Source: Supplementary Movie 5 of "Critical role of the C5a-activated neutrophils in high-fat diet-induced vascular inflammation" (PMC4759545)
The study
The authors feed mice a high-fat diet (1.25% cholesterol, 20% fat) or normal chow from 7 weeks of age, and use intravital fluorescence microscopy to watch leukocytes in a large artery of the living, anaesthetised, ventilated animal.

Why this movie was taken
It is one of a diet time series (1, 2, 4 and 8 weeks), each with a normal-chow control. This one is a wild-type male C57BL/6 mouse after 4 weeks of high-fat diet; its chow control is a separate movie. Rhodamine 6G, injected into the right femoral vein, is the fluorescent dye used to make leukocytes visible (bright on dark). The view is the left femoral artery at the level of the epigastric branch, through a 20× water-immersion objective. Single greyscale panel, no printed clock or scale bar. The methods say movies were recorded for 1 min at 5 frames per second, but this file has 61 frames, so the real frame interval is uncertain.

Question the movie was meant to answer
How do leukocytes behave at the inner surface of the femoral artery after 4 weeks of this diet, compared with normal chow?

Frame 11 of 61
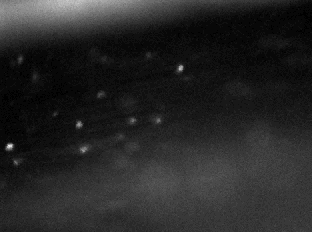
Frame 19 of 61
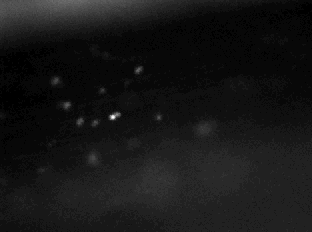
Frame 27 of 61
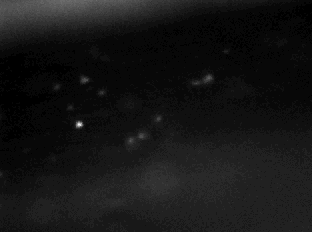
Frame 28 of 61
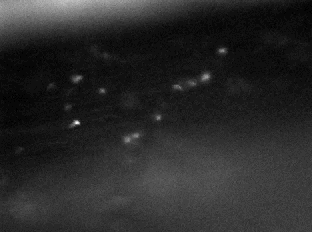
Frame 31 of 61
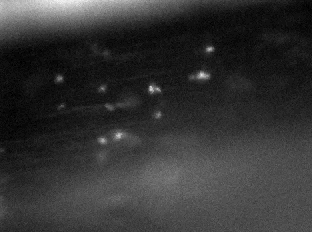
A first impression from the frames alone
Rollers bunch, pause and then run at the same wall site on separate occasions. Frames: a newcomer first appears beside this patch in frame 9 and then moves several diameters by 11. In 27 to 31 a leader slows here, its follower catches up and one runs on. In 50 to 57 a cluster forms here, creeps through 52 to 55, then strings out and accelerates. The notes explain each as passing overlap. Repetition by different cells at one place suggests local slowing. Inference: an adhesive endothelial patch, a bulge or subendothelial cell, or slower flow could hold cells briefly without arresting them.

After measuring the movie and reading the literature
Rolling white cells brake, then run, at one spot
In one movie of a living mouse artery, all seven rolling white blood cells (or clusters) that could be followed past one short stretch of wall sped up on leaving it, about threefold in the middle case, but why they do so was not tested.

A leukocyte rolling along an artery is held back by short-lived bonds, so its speed reflects local grip and flow. The first reader noticed cells bunching, pausing and running at one place. The pattern is there, but its cause is untested, and the place is neither unusually slow nor shown to be unique.

The field is stable and a kymograph along the lane shows tracks bending at x about 113-131. I hand-linked eight passages in four groups of frames. Median speed was 4.0 px/frame in the site and 14.3 just downstream. All 7 measurable passages accelerated (p=0.016), but cells within a group are not independent, and four of four groups alone would give only p=0.125. Braking on arrival is seen in the 4 of 4 passages with an upstream segment. In frames 22-31 a leader brakes, its follower catches up and one leaves; in 50-59 a cluster creeps, then strings out. The frame 9-11 example shows no clear pause.

Several measurements count against a special sticky patch. Site speed matches parallel lanes at the same x (p=0.33); arrival speed does too (p=0.13). Only the downstream run stands out (14.3 against 5.1, p=0.0008). In two groups the few parallel cells at the same x were also slow. The site ranks first of 158 windows but fails field-wide correction (p=0.65).

Across the movie, different cells passing one place more than 8 frames apart shared relative speed (p=0.001; p=0.0002 without this site). Within 8 frames the effect was not significant (p=0.17), and another analysis setting gave p=0.07. Two of four testable other movies showed a weak place effect; the chow control was not testable.

Projection is unlikely: cells come into focus well upstream and fitted width is then nearly steady. Common timing is unlikely: cells elsewhere move at 4.24 px/frame in hold frames and 4.67 in release frames.

I favour uneven grip, about 50%: ordinary rolling over 20-30 px beside a poorly gripping stretch. Local shear or relief is the main rival and would also explain a fast run. Labelled adhesion molecules, flow and depth would decide; none exists here. A role for the blurred patch is unsupported.

Fig. 1, Fig. 2, the supplement and the passages read report cell counts, not speed by position. Rolling set by printed selectin patterns is known, as are transmigration hotspots. What is left is one candidate arterial example from one animal.

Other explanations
1. Local shear or wall relief (about 25%). For: the excess is a fast downstream run, which faster near-wall flow would also give; a fixed blurred object lies near; in two groups a few neighbours at the same x were also slow. Against: no change of focus across the site. Untested.

2. Chance stop-go rolling, selected because it was seen (about 15%). For: corrected p=0.65, four groups only, window chosen after seeing the tracks, pipeline sensitivity. Against: whole-movie place effect and 7 of 7 accelerations.

3. A held or subendothelial cell snags rollers or tethers them (about 6%). For: both lie near. Against: braking is below and downstream of the held cell; the patch is blurred while rollers are sharp, so probably in another plane. Untested.

4. Projection, tilted wall or cells at different depths (about 2%). Against: fitted width falls from about 7 px at x=228 to about 2.5-3 by x about 150, then mostly stays 2-3.5 (F up to 4; a few along-flow widths larger from motion).

5. Global timing, pulse or uneven frame interval (about 2%). Against: same-frame correlation 0.02, p=0.14 and hold/release comparison.

6. Beads as one cell caught several times in an exposure. Dumbbells are common and may inflate cluster counts; cannot create position changes over 5-10 frames.

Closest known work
Nearest opened: PMC3110418 (part). HL60 cells on printed P-selectin bands roll, detach and reattach to a downstream pattern. Same: position of adhesive patches sets where cells roll. Differs: artificial surface, about 0.5 dyn/cm2, cell line. Left as new: a candidate in vivo arterial counterpart, seen in one movie, with adhesion not shown.
PMC10407253 (part): leukocytes transmigrate at hotspots, set for example by heterogeneous adhesion-molecule expression; a first neutrophil wave favours a second. Differs: adhesion and transmigration in HUVEC, not rolling speed.
PMC3591208, PMC3098847 (keyword passages): leukocyte recruitment imaged in the mouse femoral artery; the passages returned had nothing on site-dependent speed.
PMC6456621 (not opened; abstract): preferred neutrophil exit sites in vivo.

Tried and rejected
Drift: none. Global slowing: not found. Projection: not supported by cell width. Static-object contamination: masking left the place effect. Site slower than parallel lanes: not found (p=0.33). Faster upstream than parallel lanes: not found (p=0.13). Uniqueness: not established (corrected p=0.65). Same place within 8 frames: r=0.06, p=0.17, not significant. Different settings: p=0.07. Movies 13 and 16: no place effect. Eight searches listed no in vivo arterial map of rolling speed by position. No physical speeds: frame interval and pixel size are uncertain.

